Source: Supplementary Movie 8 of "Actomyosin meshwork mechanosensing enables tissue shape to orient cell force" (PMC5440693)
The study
The authors change the shape of the Drosophila embryo or its contracting ventral tissue, or cut the tissue with a laser, and examine cell shape, myosin and tension during gastrulation, when ventral cells constrict their apical surfaces and the tissue normally folds inward as the ventral furrow.

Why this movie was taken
It is a mechanical test in a live control embryo (Ctr-RNAi: knockdown of Rh3, a gene not expressed in the early embryo). A 2-photon laser repeatedly cuts along two vertical lines, each 50 µm long (yellow lines, per the caption), to lower resistance along the anterior-posterior (horizontal) axis. Methods give a cut every 30-60 s. Magenta: Gap43::mCherry, cell membranes. Green: sqh::GFP, myosin II. Top: surface view of the ventral side, anterior presumably left as in the paper's figures; maximum projection of apical myosin plus a single apical membrane slice. Bottom: YZ cross-section of the same embryo. Printed clock 0 to 12 min, 80 frames; no scale bar visible in the frames supplied.

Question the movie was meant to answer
When the tissue is cut repeatedly along these two lines, what happens to the shape of the cells between them, to their myosin, and to the tissue in cross-section?

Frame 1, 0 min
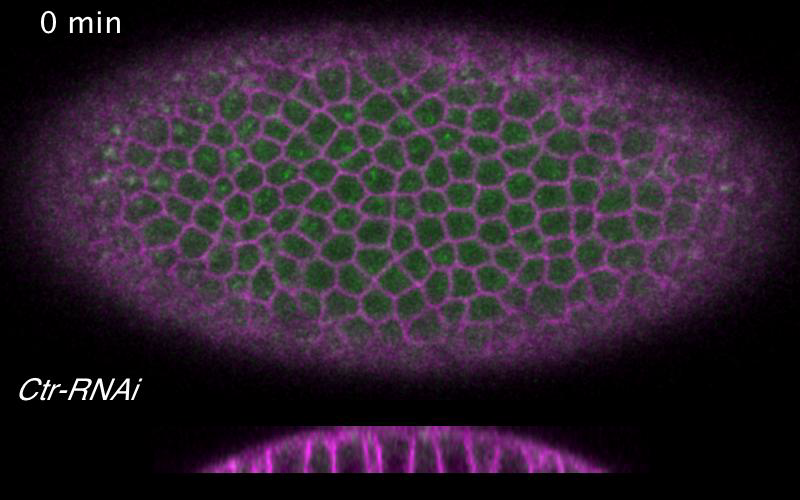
The ventral epithelium of this embryo is at the threshold of gastrulation, with myosin only starting to gather at its cell apices. It is a single sheet of tall cells, and the future mesoderm runs as a band along the ventral midline. From other work, Twist and Snail switch on apical signalling through Fog, T48 and RhoGEF2 in these cells. Rho1 and its kinase then activate myosin II across the middle of each apex. Pulses of contraction pull on adherens junctions, which link the cells into a network that transmits tension. Because the band is much longer than it is wide, tension is normally higher along the anterior-posterior axis. Cells therefore shorten mainly across the band, staying long along it, and the sheet folds inward.

Repeated cuts across the long axis should lower that lengthwise resistance, testing whether it dictates the direction of constriction.

For now, Gap43 outlines rounded polygonal apices of uneven size with no strong common elongation. Sqh is mostly diffuse, with weak medial spots in scattered cells, some of them small, which probably mark early contractions; no connected myosin network spans the tissue. In cross-section the surface is still smoothly convex, without a furrow, and no cut is evident.

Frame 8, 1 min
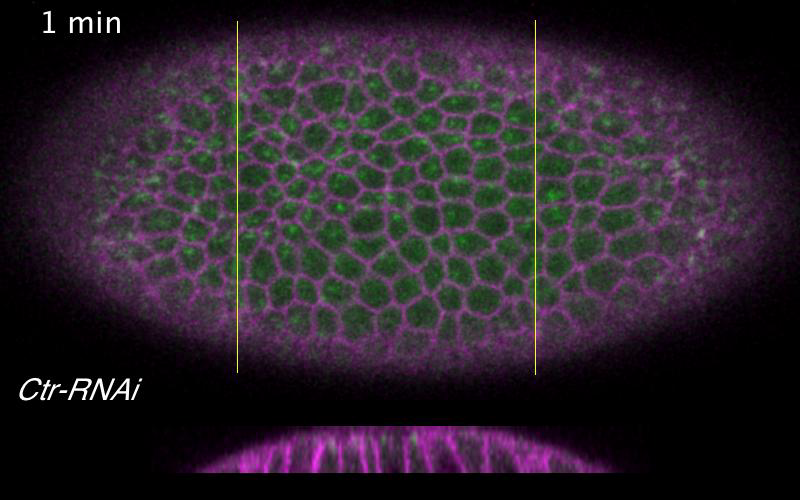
The ventral cells are starting to contract while the first laser cut weakens their connection along the anterior-posterior axis; a second cut is marked at 1 min. After the first, several midline cells on the anterior cut line have broad, myosin-poor apices, while Gap43 still outlines them continuously. The laser has therefore probably disrupted the cortical actomyosin without tearing the cells open, so these apices yield instead of pulling. Bleaching could account for some of the lost sqh signal, but not for the wider apices. The brief sqh streaks along the flanking parts of the cuts fade within a few frames, so they are more likely a laser effect than lasting myosin recruitment.

Between the cuts, medial myosin spots become more numerous and some apices shrink beside larger neighbours, as expected of unsynchronised early pulses. Similar spots lie outside the cuts, so this rise is probably developmental rather than a response to cutting. No supracellular meshwork has formed, and the cross-section remains convex.

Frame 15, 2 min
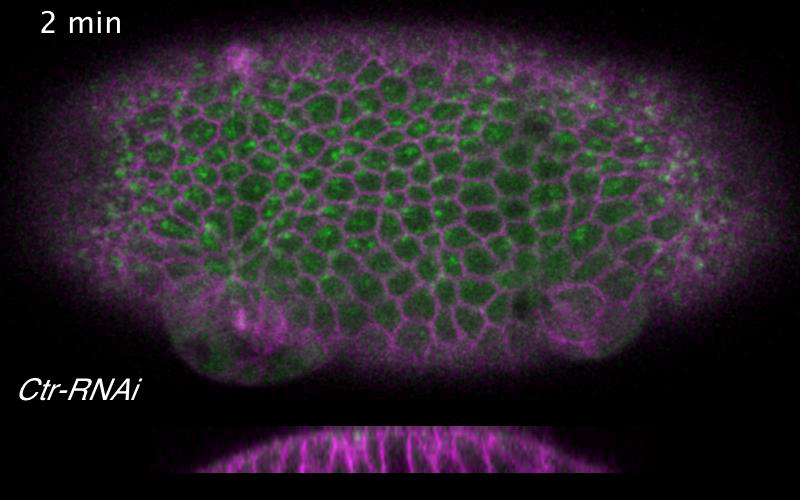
The repeated cuts are now injuring cells at the flank ends of the lines, while the ventral cells between them keep building up contractile myosin. At the anterior line, sqh gathers into a bright focus beside a rapidly swelling bulge, and neighbouring cells stretch radially toward it. A smaller focus precedes a bulge on the same flank of the posterior line. The bulges probably consist of membrane and cytoplasm pushed out of damaged cells. By 2 min a Gap43-rich spot also marks the opposite flank end of the anterior line. The sqh foci dim within a few frames, but the anterior neighbours stay stretched, suggesting a local wound-like contraction or inward collapse. My earlier view that the cuts left cells intact, with only a brief laser effect on sqh, therefore fails at these sites.

After a third cut just before 2 min, apices along the posterior line remain broad and myosin-poor. Between the lines, medial sqh patches strengthen in more cells and apical sizes become more uneven, but no continuous meshwork or common change in elongation is clear. The cross-section remains convex, so contraction is not yet folding the tissue.

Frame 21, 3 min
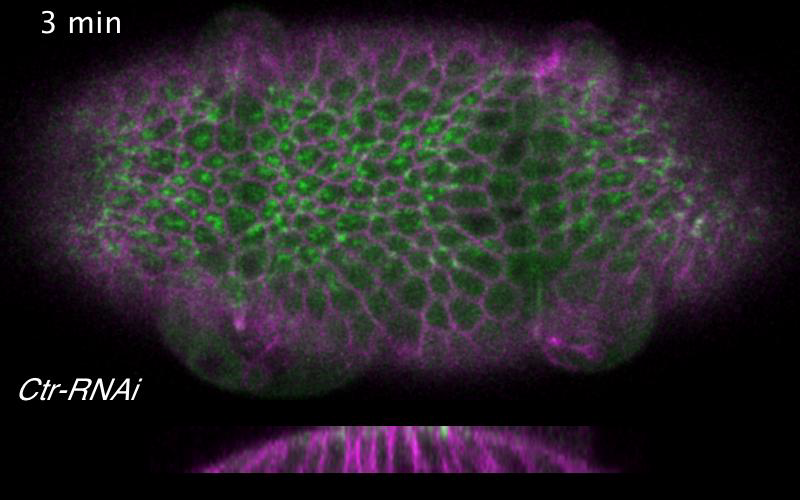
The ventral cells between the cuts are now constricting together, and the weakened cells along the posterior line are giving way to their pull. Medial sqh patches brighten in many more cells as their Gap43 outlines shrink, and brighter sqh spots begin to link up in short chains across neighbours near the posterior line. Next to them, myosin-poor apices stay broad and shift slightly toward the contracting group, and several neighbours lengthen along the anterior-posterior axis. Flank cells become drawn out obliquely toward the same region. These deformations fit passive stretching by contractile neighbours, although the loss of sqh could include bleaching.

A fourth cut falls within this interval. Bulges also appear at the other flank end of both lines, the posterior one with a bright Gap43 focus, so injury now affects both flanks and may itself distort nearby cells. Constriction also continues outside the lines, so it is probably mainly developmental. The cross-section shows apical sqh but remains convex, with no furrow.

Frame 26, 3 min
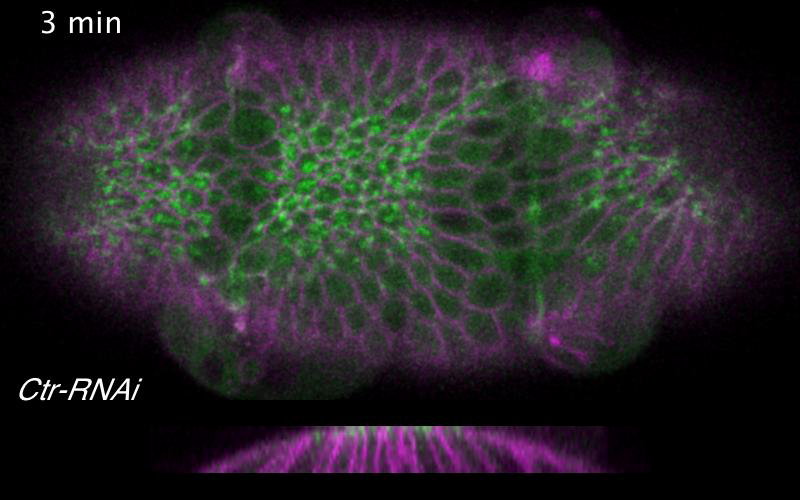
The contracting ventral tissue is separating mechanically into three groups, and the group between the cuts is shrinking along the embryo's length as well as its width. Another cut falls midway through the interval. Afterwards the middle cells draw away from both lines into a compact cluster of small, fairly rounded apices rather than lengthwise-elongated ones. This is what lowered anterior-posterior resistance predicts: myosin force that would normally meet strong lengthwise tension can now shorten cells in both directions.

Sqh patches brighten and crowd together, with more links across neighbours, partly because shrinking apices concentrate the myosin. Myosin-poor cells now widen along the anterior line too, while those at the posterior line stretch lengthwise and flank cells lengthen toward the cluster, probably passively. Contractile groups beyond each line pull the opposite way. Sqh streaks at the posterior line may be wound-associated myosin or a laser effect.

In cross-section, apical sqh spans more converging cells, yet the surface remains convex, so apical constriction is well under way without a furrow.

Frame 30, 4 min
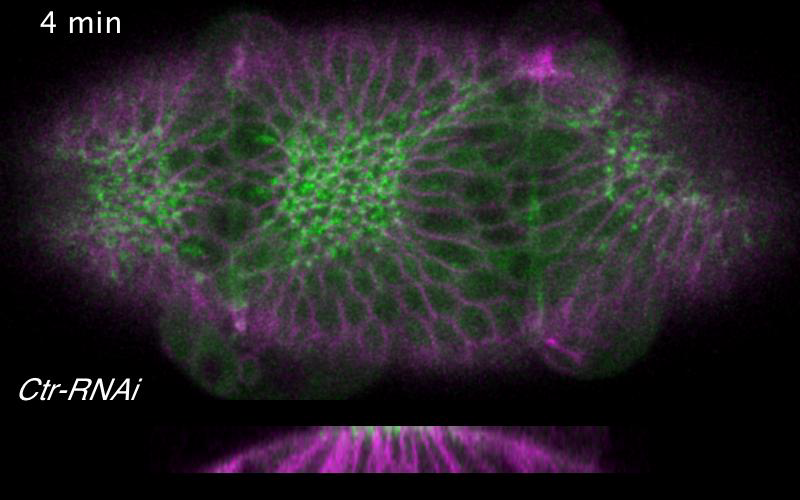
The ventral cells between the cuts now contract as one unit, pulling in from all sides with little favoured axis. Their apices keep shrinking while staying small and fairly rounded, and the cluster compacts from about 20 by 17 µm to about 16 by 15 µm, a nearly circular patch. Sqh spots have joined into a dense meshwork across many cells, without lengthwise fibres. Non-contracting neighbours are drawn into rays all around the cluster, a strain pattern expected if tension is now similar lengthwise and crosswise.

No new cut is marked in this interval, so the contraction continues on tissue that is already weakened. The thin streaks left at both lines by the previous cut hold their position while the tissue moves past, so they are probably a laser mark rather than wound myosin in the cells. The groups beyond the lines also retreat from them, widening the weakened zones, although Gap43 still outlines stretched cells there, so the tissue is compliant rather than fully severed. Several broad anterior-line cells are not simply myosin-poor, as I described them: sqh condenses into a patch on the side away from the line, probably cortex that survived the laser or recovered between cuts.

In cross-section, the ventral cells lean together more tightly at their apices, but no furrow has formed, so strong constriction has not yet produced folding.

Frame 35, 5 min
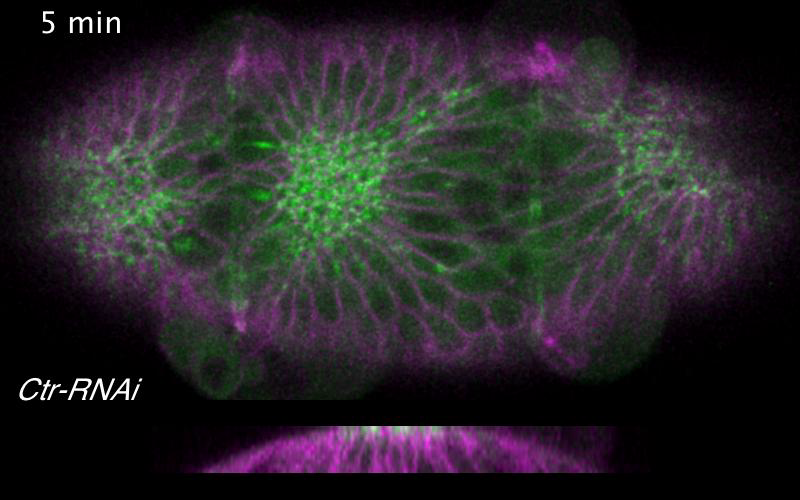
The ventral cells between the cuts keep tightening into a smaller, still nearly round patch. Their apices shrink further, and sqh foci crowd into an almost continuous meshwork. The patch retreats mostly from the posterior line while its anterior edge barely moves, so resistance is probably lower on the posterior side, where the myosin-poor cells stretch into longer wedges. No fresh cut is obvious, so this is probably continued contraction against tissue that is already weakened.

The symmetry is not complete: an oblique row of sqh-bearing, drawn-out cells still reaches from the cluster toward the injured flank end of the posterior line. It may be a tension path anchored at the wound.

Beyond the posterior line, scattered sqh spots multiply and join into a looser network with cells radiating from it. This group, probably later to contract, builds its own centre of tension. In cross-section, apical sqh is denser but the surface has not indented, so stronger contraction still has not produced a furrow.

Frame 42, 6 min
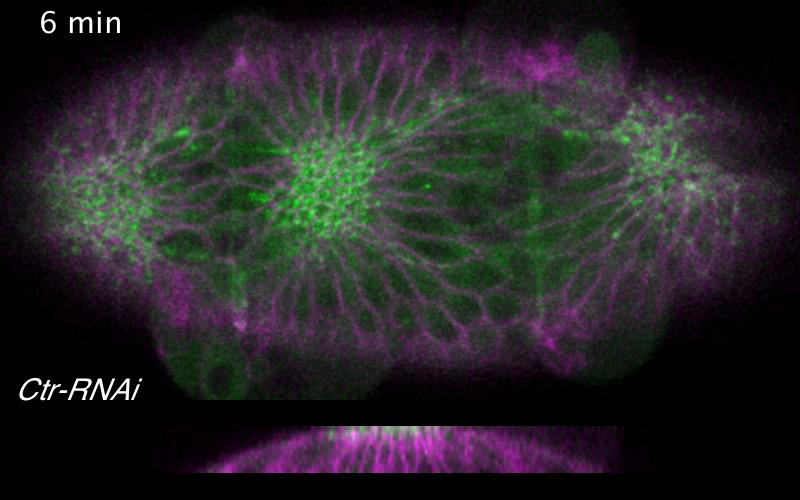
The anterior group of contracting ventral cells draws further away from the centre, leaving all three groups as separate contraction points. Its near edge retreats gradually, by about 2.4 µm over this minute, with no sudden recoil and no cut marked. The movement is therefore probably the group's own contraction against weakened tissue rather than tension released by a fresh cut. The cells in between are drawn out lengthwise, yet Gap43 still outlines them, so they remain a compliant bridge between the two groups.

One of these stretched cells gains a bright sqh streak on its anterior side during the retraction, while an older patch in a neighbour fades. Cortical myosin is therefore probably being rebuilt or swept together in damaged cells.

The central patch loses only about a fifth of its area and stays nearly round, surrounded by stretched cells, and its sqh stops brightening, so constriction is slowing. The oblique sqh row toward the wound is dimmer than at 4 min but persists, and its cells stay elongated, so it may still carry some tension. The posterior group gains sqh and tightens. The cross-section still shows no furrow despite dense apical myosin.

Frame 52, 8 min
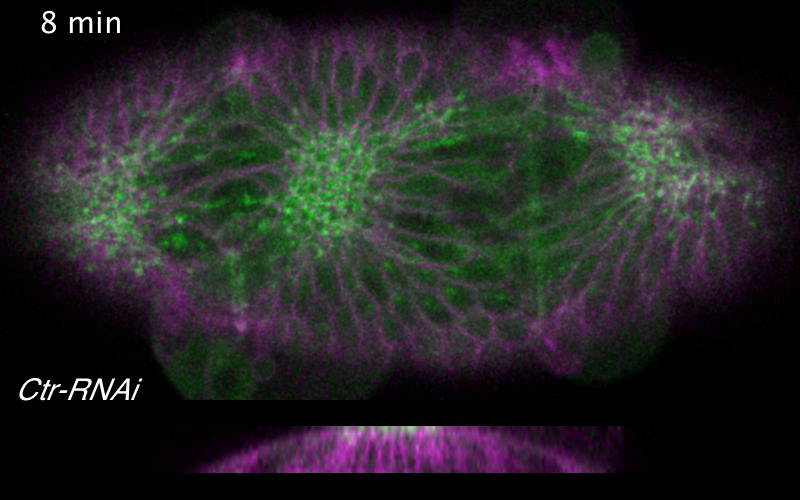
The central patch has stopped contracting and the outer groups are slowing, while the damaged cells between them regain cortical myosin. The central patch keeps about the same nearly round outline, so its pull is probably balanced by stretched neighbours on all sides. Its sqh dims by about a fifth relative to the surrounding cells, while the outer groups hold or gain sqh. Bleaching alone does not explain that difference, so the patch's contractility has probably passed its peak.

Along the anterior line, a flank cell's sqh condenses into a bright medial patch that persists. A midline neighbour's streak extends anteriorly into a lengthwise chain, and another cell gains a new medial streak. Weaker streaks appear in the elongated cells on the posterior side. This sustained gain supports cortical rebuilding, and the lengthwise alignment suggests that myosin is organising along the stretch. There is no sign yet that these cells pull the groups together: the anterior group's near edge retreats a further 1.6 µm before settling.

The oblique row regains sqh near its far end, so its earlier dimming was not permanent. No fresh cut is obvious. The cross-section shows no furrow, although the panel edge clips the apex, hiding any slight flattening.

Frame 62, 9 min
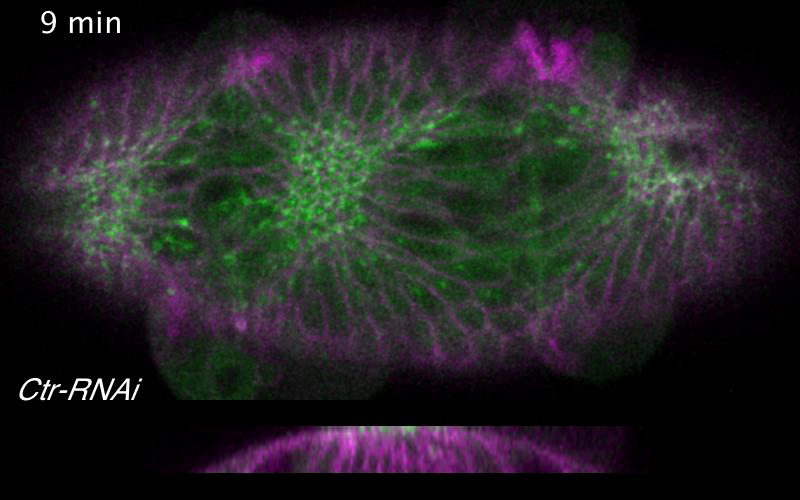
The posterior contractile group, beyond the cut line, is probably starting to fold inward, while the central patch stays at the surface. A dark gap opens progressively within its posterior half, between two diverging arms of sqh-rich cells, and deepens steadily rather than in a cut-like step. Cells along the midline there have probably sunk below the imaged apical layer, though a local tear cannot be excluded. In an uncut control embryo from the same study, the furrow likewise appears first as a dark notch at the ends of the view and then closes along the midline. If this is folding, part of the band beyond the cuts can bend while the isolated, rounded centre does not.

The central patch hardly changes in outline and only slightly in myosin, so its force balance persists. Between the anterior groups, one apex next to the patch becomes broad and rounded, and the lengthwise sqh chain breaks into patches, weakening my idea of a durable tension cable. New medial sqh spots appear in damaged cells near the posterior flank and persist, supporting cortical recovery. There, Gap43-rich membrane sharpens into a crumpled fold, probably injured tissue being compressed. The clipped cross-section still shows no furrow.

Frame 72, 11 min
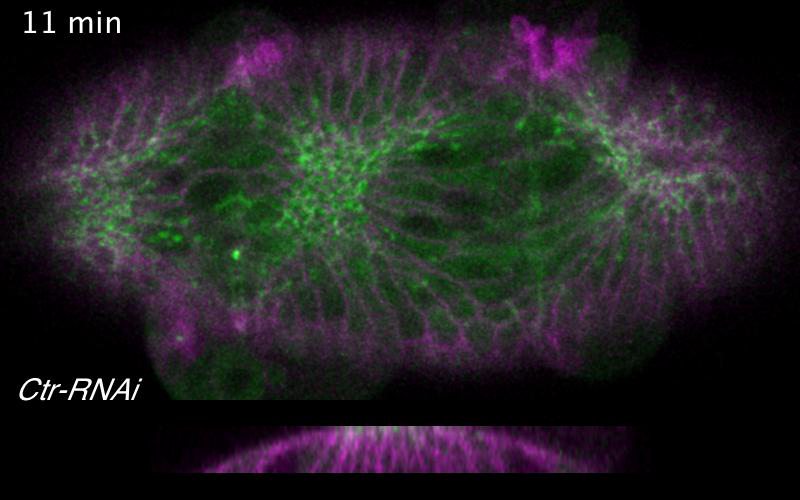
The posterior group is probably continuing to fold inward, while the central patch remains at the surface in a stalled balance of forces. The dark gap in the posterior group narrows to a slit as its two sqh-rich arms draw together from about 8 to 6 µm apart, and Gap43 signal then fills it, while Gap43-outlined flank cells stay stretched toward it. The group's near edge also creeps about 1.7 µm toward the centre. A tear under tension should gape wider, so this favours cells sinking beneath converging lips, although wound closure or a change in focus could look similar.

The central patch keeps its nearly round outline, and the spacing and width of its sqh foci stay about the same. Its sqh is slightly dimmer, but the outer groups dim too, so bleaching may explain much of this. The cells are neither constricting further nor visibly relaxing, as expected if contraction is held by stretched neighbours.

Damaged cells continue to regain myosin: a compact sqh focus appears and brightens near the anterior line, and sqh patches persist at the posterior flank, next to the folding group. The clipped cross-section still shows a convex surface with crowded apices and no furrow.

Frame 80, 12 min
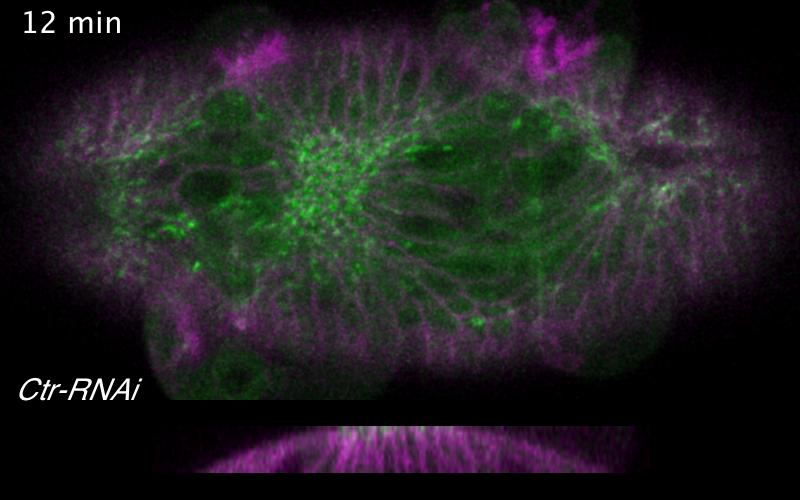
The central patch is still held at the surface at the end of the movie, while the outer groups may be leaving it. In the anterior group both sqh and Gap43 drop abruptly in the last 20 s or so, by roughly a quarter to a third, first at its anterior midline, leaving flank arms and a posterior rim. The loss of both markers means that the tissue has left the imaged layer rather than only lost myosin. The posterior group dims at the same time while the centre does not, so sinking of both ends, or a small tilt or focus shift of the curved embryo, could explain it, and the change is too brief to decide.

The posterior gap reopens and darkens between its sqh-rich arms, so its earlier narrowing was not lasting closure and cannot rule out a tear.

The central patch stays nearly round, with dense, distinct sqh foci. Myosin recovery nearby is uneven: one rounded anterior-line cell remains sqh-poor, a neighbour's patch compacts, and the bright focus dims while drifting anteriorly.

The clipped cross-section still shows no furrow, with apical sqh at the top of the section. With lengthwise resistance lowered, the central cells constricted nearly isotropically but did not visibly fold by 12 min.

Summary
Ventral cells link their apical actomyosin through adherens junctions, so each cell's shortening depends on its own myosin and on its neighbours' resistance. At 0 min, apices were rounded and sqh mostly diffuse. Five cuts are marked, about 47 s apart, the last at about 3.5 min. From about 1 to 3 min, medial sqh patches strengthened while cuts left myosin-poor, yielding cells along both lines and injured cells at their flank ends. By 3 to 4 min, contraction had separated into three groups. The central group shrank lengthwise and crosswise, joined its myosin into a dense meshwork, and by 5 min formed a nearly round patch with neighbours stretched into rays. Gap43 still outlined stretched cells between groups, so the tissue was weakened rather than fully severed. The outer groups retreated gradually, without later recoil steps. From about 6 to 8 min the central patch stalled and its sqh dimmed by about a fifth, probably balanced by those neighbours, while some damaged cells regained myosin. From 9 to 12 min the posterior group probably began to sink, and the anterior group perhaps in the last seconds, whereas the centre stayed at the surface and no furrow appeared in cross-section.

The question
Largely yes, most clearly on cell shape. Between the cuts, cells constricted nearly isotropically: their median length-to-width ratio stayed near 1.1 from 0 to 4 min, and the patch went from about 27 by 19 µm at 3 min to 12 by 12 µm at 6 min. In the study's uncut control, mean anisotropy rises to about 2 by 7 min. Medial sqh spots became a dense, connected meshwork whose texture had no lengthwise bias (4 to 12 min), whereas control myosin becomes increasingly lengthwise. Sqh lay slightly nearer the Gap43 outlines than the apex centres, a weak hint of the myosin rings reported for the same cuts in a companion movie. In cross-section, apical myosin crowded together but the surface stayed convex through 12 min, while an uncut control closes its furrow by about 7 to 8 min. This supports lengthwise resistance shaping constriction and suggests it aids folding, as in a model where the midline pulls like a string anchored toward the poles (PMC9187723). The folding result is weaker: the panel clips the apex, and injury or folding later than filmed could contribute. Tension was not measured.

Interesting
First, the outer groups may fold while the centre does not: a dark gap opens in the posterior group from about 9 min, resembling the end notches of the control furrow, and both markers drop in the anterior group in the last seconds (12 min). Remaining attachment toward the poles, or local curvature, could help bending. I am moderately unsure, since tearing, tilt or defocus could look similar; deeper cross-sections through all three groups would tell.

Second, damaged cells regain myosin as streaks, often lengthwise, between the groups (5 and 8 min), then patches (12 min). Stretch might guide cortical rebuilding. The gain is fairly certain, its cause is not; F-actin and Rho1 reporters, with recoil cuts along and across the streaks, could test it.

Third, the central patch settles nearer the anterior line, about 7 µm from it against about 23 µm from the posterior line (8 min), with longer stretched cells posteriorly. The posterior side may be more compliant, or unequally damaged. The asymmetry is clear in this embryo only; repeating with shifted lines and matched damage, and measuring recoil on both sides, would separate these.

